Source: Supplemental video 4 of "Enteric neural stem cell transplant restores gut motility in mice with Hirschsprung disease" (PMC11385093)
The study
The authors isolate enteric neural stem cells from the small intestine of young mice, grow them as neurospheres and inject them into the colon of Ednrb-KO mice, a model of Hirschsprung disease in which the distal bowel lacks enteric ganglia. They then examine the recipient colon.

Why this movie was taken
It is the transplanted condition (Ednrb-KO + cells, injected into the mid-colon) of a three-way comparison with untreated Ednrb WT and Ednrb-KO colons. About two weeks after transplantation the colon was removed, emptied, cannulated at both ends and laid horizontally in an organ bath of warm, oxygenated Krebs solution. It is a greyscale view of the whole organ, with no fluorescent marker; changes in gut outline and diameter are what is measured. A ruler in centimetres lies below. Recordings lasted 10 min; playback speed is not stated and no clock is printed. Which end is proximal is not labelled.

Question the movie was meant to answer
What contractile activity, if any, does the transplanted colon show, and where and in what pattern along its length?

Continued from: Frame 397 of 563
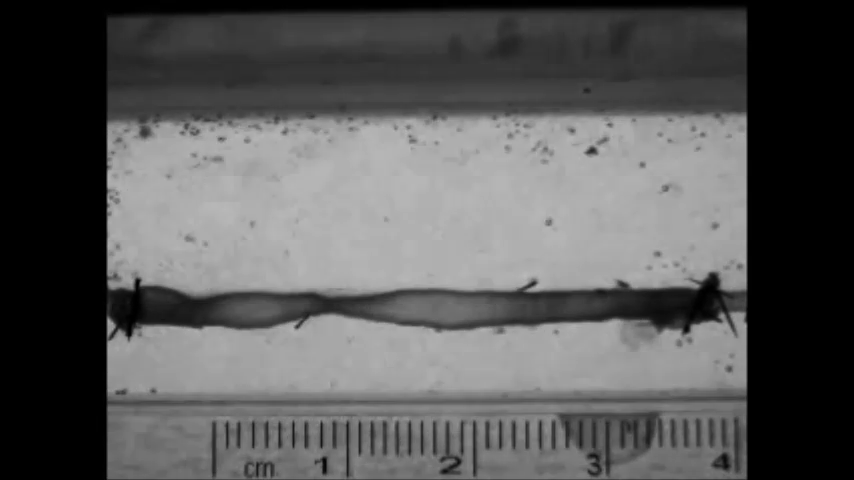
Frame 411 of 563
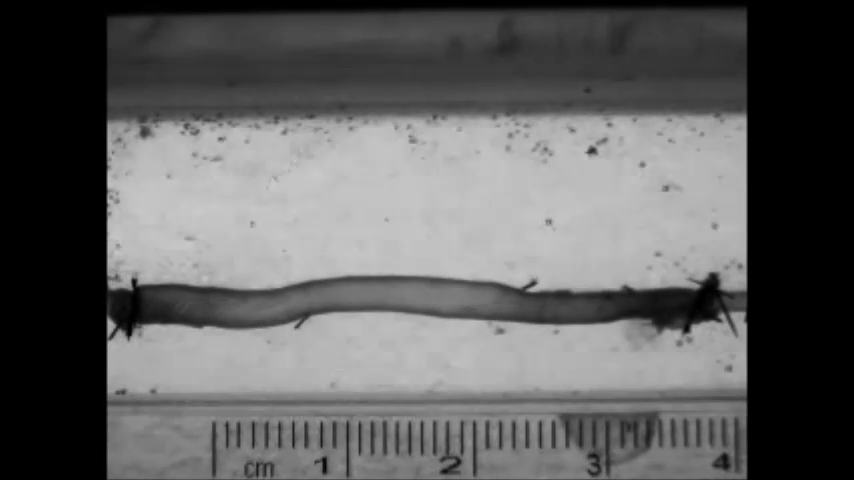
The sixth wave takes the usual route and dies in the mid-colon. By 399, circular muscle about 5 mm past the tag is squeezed to roughly 1.6 mm, while muscle at the tag has reopened. By 402 only a shallow step about 6 mm past the tag remains, and by 404 it is gone. Farther on, to about 14 mm, the wall narrows only mildly for a few frames. The ring loses force quickly instead of slowing at full strength.

All six waves have lost their strong squeeze roughly 6–9 mm past the tag, which favours a regional limit over random decay. Other Ednrb-null mice lack ganglia in the distal colon, and the colon just proximal has fewer neurons than normal [PMC9360620]. If this wave starts proximally, native neurons may drive it and it may fade where they thin out. Weak pacemaker coupling, or resistance from fluid ahead, is also possible. This stop does not show whether the graft extended the wave.

The notch near the tie again relaxes last, lingering faintly until about 406. The tube bows from 402 as the wave collapses, consistent with late longitudinal relaxation, then flattens slightly by 411 with no new ring.

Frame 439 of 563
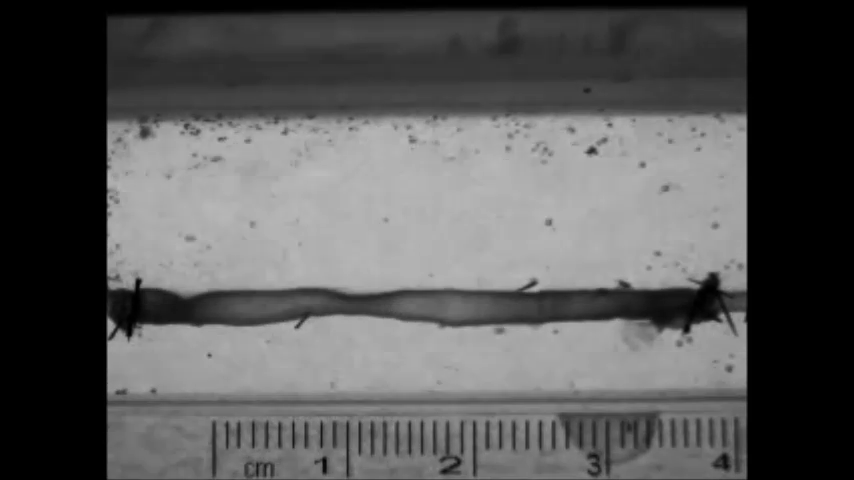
The colon launches a seventh wave along the same route, starting from rest. Both layers stay relaxed through 420. From 421 circular muscle darkens and narrows beside the tie opposite the dark end. At 430 the wall from about 5 mm on the tie side of the tag to about 3 mm beyond it begins to narrow almost at once, with small scallops along one edge, so muscle is recruited over some 8 mm in patches before it merges. By 434 the tag region is squeezed to about 1.3 mm; by 439 it has reopened, and the tightest point, about 1.7 mm wide, lies some 4 mm farther into the mid-colon.

At 434 the pocket between the two sites also narrows, to about 2.3 mm, so contraction spreads through it rather than jumping, although fluid pushed into the mid-colon (about 3.1 mm) could contribute.

The waves reach 5 mm past the tag near frames 75, 125, 213, 264, 307, 396 and 437. Most are 40–50 frames apart, and two gaps, of 88–89, are about double. A slow pacemaker or neural rhythm that sometimes fails to recruit circular muscle would fit, since the tube shortened alone near 157 and 361–367, inside those two gaps.

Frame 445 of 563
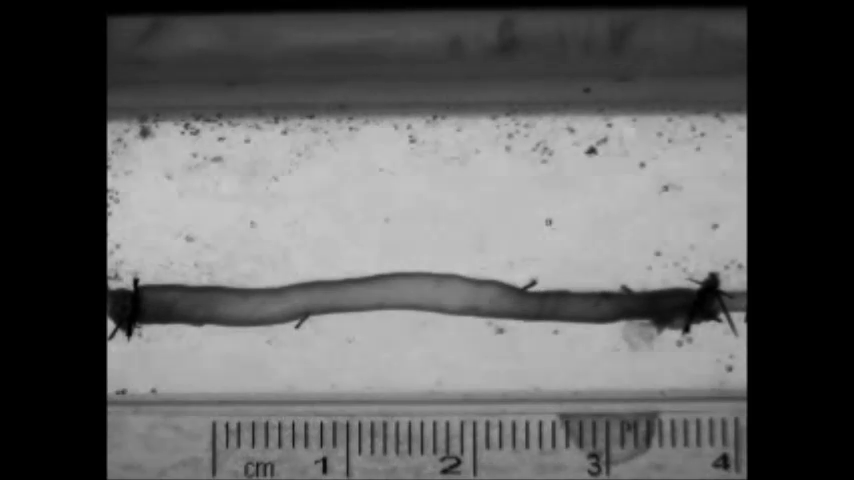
The seventh wave dies in the usual region, and the colon returns to its relaxed state. Circular muscle about 4 mm past the tag loosens almost in place, from about 1.7 mm wide to more than 2 mm by frame 441, and leaves only a shallow dip by 442. Farther on, to about 14 mm, the wall narrows mildly and briefly, with no pinch. The contraction is therefore losing drive where it stands, and another failure here strengthens the case for a regional limit, whether in neurons, pacemaker coupling or muscle. The graft's contribution remains unknown.

The notch near the tie fades over the same few frames, so it does not always relax last, as I implied. Nearly simultaneous release at sites more than 1 cm apart could reflect shared inhibition or the end of a common burst.

The mid-colon then bows by about 1.1 mm, mostly between 441 and 444, while staying near 3.0 mm wide. Lengthening without obvious widening suits longitudinal relaxation, although refilling could help. Wall nearer the dark end stays between 2.3 and 2.5 mm wide, showing no ring.

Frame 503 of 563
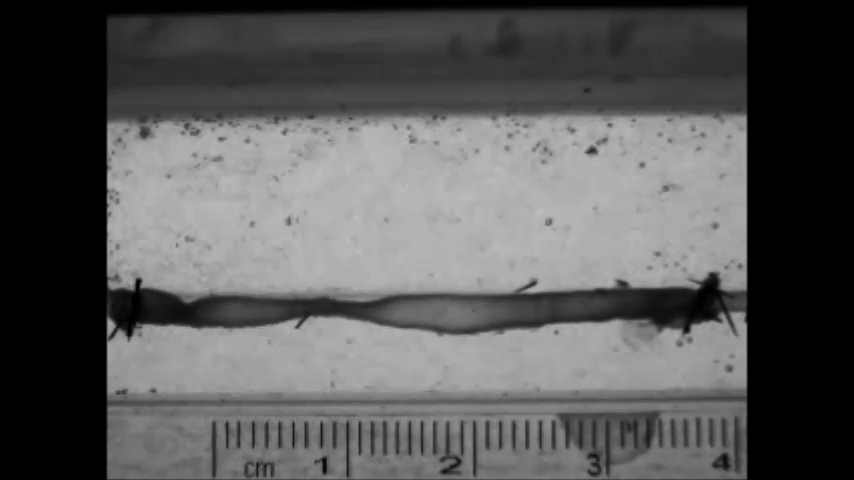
The colon rests, fires one short travelling ring at the tag, then launches a full contraction from the tie end. Both layers stay relaxed through 470. At 474 a narrow ring flickers at the tag and opens again. From 478 a ring forms just on its tie side and moves past it, reaching about 2.5 mm into the mid-colon by 486, where the tube is squeezed to about 1.8 mm. It is gone by 489. The tie segment makes no notch during this, so the tag region can fire without it, as in the 230–263 burst, and the ring stops about where the one at 243 did.

At 489 the wall beside the tie darkens and narrows while the tag opens. The front reaches 4 mm from the tie by 492, crosses the pocket and closes the tag region by 499–500. By 503 circular muscle there and to roughly 4 mm beyond is squeezed to about 1.3 mm. The mid-colon fills to about 3.2 mm just before, and the tube straightens.

The short ring came about 40–50 frames after the last wave, so a rhythm whose beats sometimes recruit too little muscle still fits. Neural and pacemaker drive both remain possible.

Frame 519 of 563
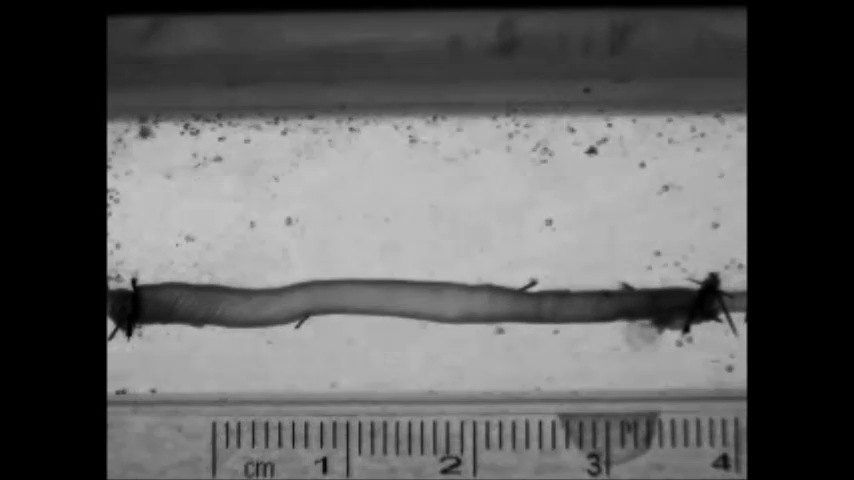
The eighth wave follows the same route and dies in the same region. At 506, circular muscle about 5 mm past the tag is squeezed to roughly 1.7 mm while muscle at the tag has reopened. By 508 it loosens nearly in place to about 2 mm, and by 511 it is gone; wall farther on, to about 14 mm, only narrows mildly around 505–508. Such a consistent loss of force supports a regional limit in neural drive, pacemaker coupling or muscle, but cannot locate the graft.

The notch near the tie again outlasts the wave, fading only around 511. The mid-colon bows mainly between 508 and 514, then flattens by nearly 1 mm by 519 without widening or forming a ring. This suggests the longitudinal muscle relaxes and then partly regains tone on its own, although fluid leaving could also straighten the tube.

This wave comes about 65 frames after the seventh, and only about 20 after the short ring at the tag, so the 40–50-frame rhythm is not exact. Oblique folds reappear beside the tie as it relaxes, again modestly favouring that end as proximal.

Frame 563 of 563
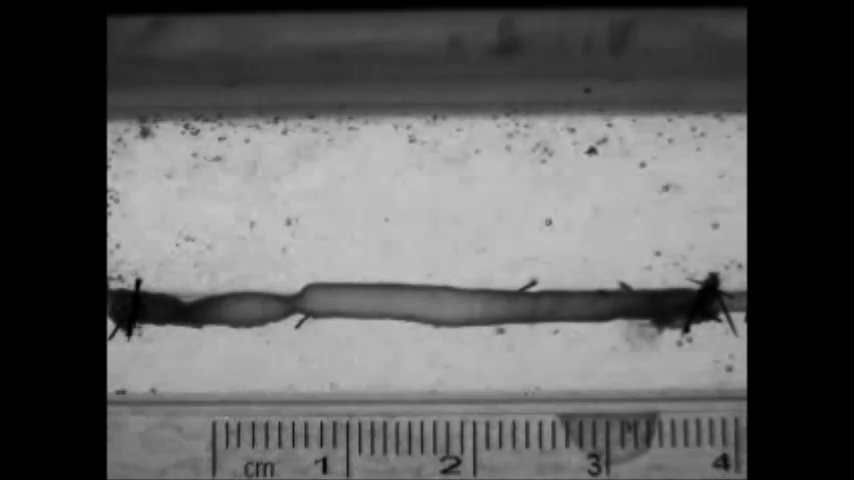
The colon starts a contraction in the mid-colon itself, then returns to its usual sequence. At 534 a shallow one-sided dent appears about 8 mm past the tag, but it is gone by 538 without becoming a ring. At 540–541 a separate dent forms about 3 mm past the tag. That one closes into a ring, and its tightest point, about 1.6 mm wide, moves away from the tag to nearly 7 mm past it by 549, while the tag stays open. The ring therefore travels in the usual direction from a new starting point.

It squeezes hard within the zone where most earlier waves weakened, so muscle there can contract. Those waves more likely lost neural or pacemaker drive, or met resistance.

The segment beside the tie starts contracting at 546, before the mid-colon ring has relaxed, and is tightly squeezed by 556, by which time that ring has gone. The front then crosses the pocket, which narrows to about 2.1 mm, and by 563 a ring has formed just on the tie side of the tag.

The recording ends with tie-to-tag order intact. It shows recurrent travelling contractions and another initiation site, but no ring reaches the dark end. Only comparison with untreated knockouts, plus graft mapping or nerve blockade, could implicate transplanted neurons.

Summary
The colon's circular muscle squeezes the lumen and its longitudinal muscle shortens the tube. Both are normally paced by interstitial cells of Cajal and coordinated by enteric neurons, none of which are visible here. The colon starts relaxed (frame 1). It then repeatedly forms a ring, roughly 1.2–1.8 mm wide, near a wall tag about 1.3 cm from the tie opposite the dark end. Eight of these rings travel into the mid-colon (56–87, 103–133, 193–219, 247–273, 300–316, 388–403, 430–443, 498–511). Two shorter ones die within 3 mm of the tag (230–243, 474–487).

From the third wave on, most begin beside the tie (179, 286, 373, 421, 489) and spread along the wall to the tag. The strong squeeze gives out about 6–9 mm past the tag; only mild narrowing reaches about 14 mm. Between waves the gut relaxes and bows (331), sometimes shortening without a ring (157, 361–367). Late on, a ring starts in the mid-colon itself (541–553), and the recording ends during another tie-to-tag spread (563).

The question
The movie answers it in part. The transplanted colon shows strong, recurrent contractions that travel in one direction, from the tie or tag toward the dark end. Waves are usually 40–50 frames apart, with gaps up to about 90. From tie to fading zone they cover roughly half the 4.4 cm segment. No ring reaches the dark end.

In the study's two companion recordings, which by their order are probably the untreated WT and Ednrb-KO colons, the patterns differ. The first shows brief strong waves, about 45–95 frames apart, running from the corresponding end to the opposite end in view. The second shows two long, slowly advancing constrictions about 280 frames apart, held for tens of frames, that stop partway. The transplanted colon has the brief, frequent waves of the first but incomplete travel. In other work, mouse colonic waves start proximally, and in empty, unstimulated colons cover only about half the length [PMC4021129], so a short run alone is not proof of aganglionosis.

One colon per condition cannot show that grafted neurons cause the difference. Orientation and graft position are unmarked, native ganglia may persist, and myogenic activity remains possible. Rates per minute are uncertain without a clock; if the clip spans the ten-minute recording, one frame is about one second.

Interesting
1. Eight waves lose force in the same region, yet muscle there contracts strongly at 549. Neural or pacemaker drive may weaken there, for instance where ganglia thin out. Reducing transmission with loperamide likewise leaves short waves in the proximal colon of normal mice [PMC11390470]. The pattern is clear; the cause is a guess. Map neurons, graft cells and Kit-positive pacemaker cells against the recorded zone, and repeat with tetrodotoxin.

2. The two muscle layers can act separately: the tube straightens without a ring (157, 361–367), and a ring closes while the tube is bowed (251). Both silent shortenings fall inside the two longest gaps between waves, as if a regular beat failed to recruit circular muscle. I am moderately sure of the separation, because fluid leaving could also straighten the tube; the missed-beat idea is a guess. Measure length, diameter and pressure together, with cholinergic and nitric oxide blockers.

3. There are at least three starting sites: beside the tie (286, 373), at the tag (56, 247) and in the mid-colon (541), yet every wave runs the same way. A shared direction from different origins suggests polarised neural wiring, though a pacemaker gradient could also do it. The directions are fairly sure; the mechanism is open. Use calcium imaging and hexamethonium, and test whether pinching the mid-colon ever launches a wave back toward the tie.

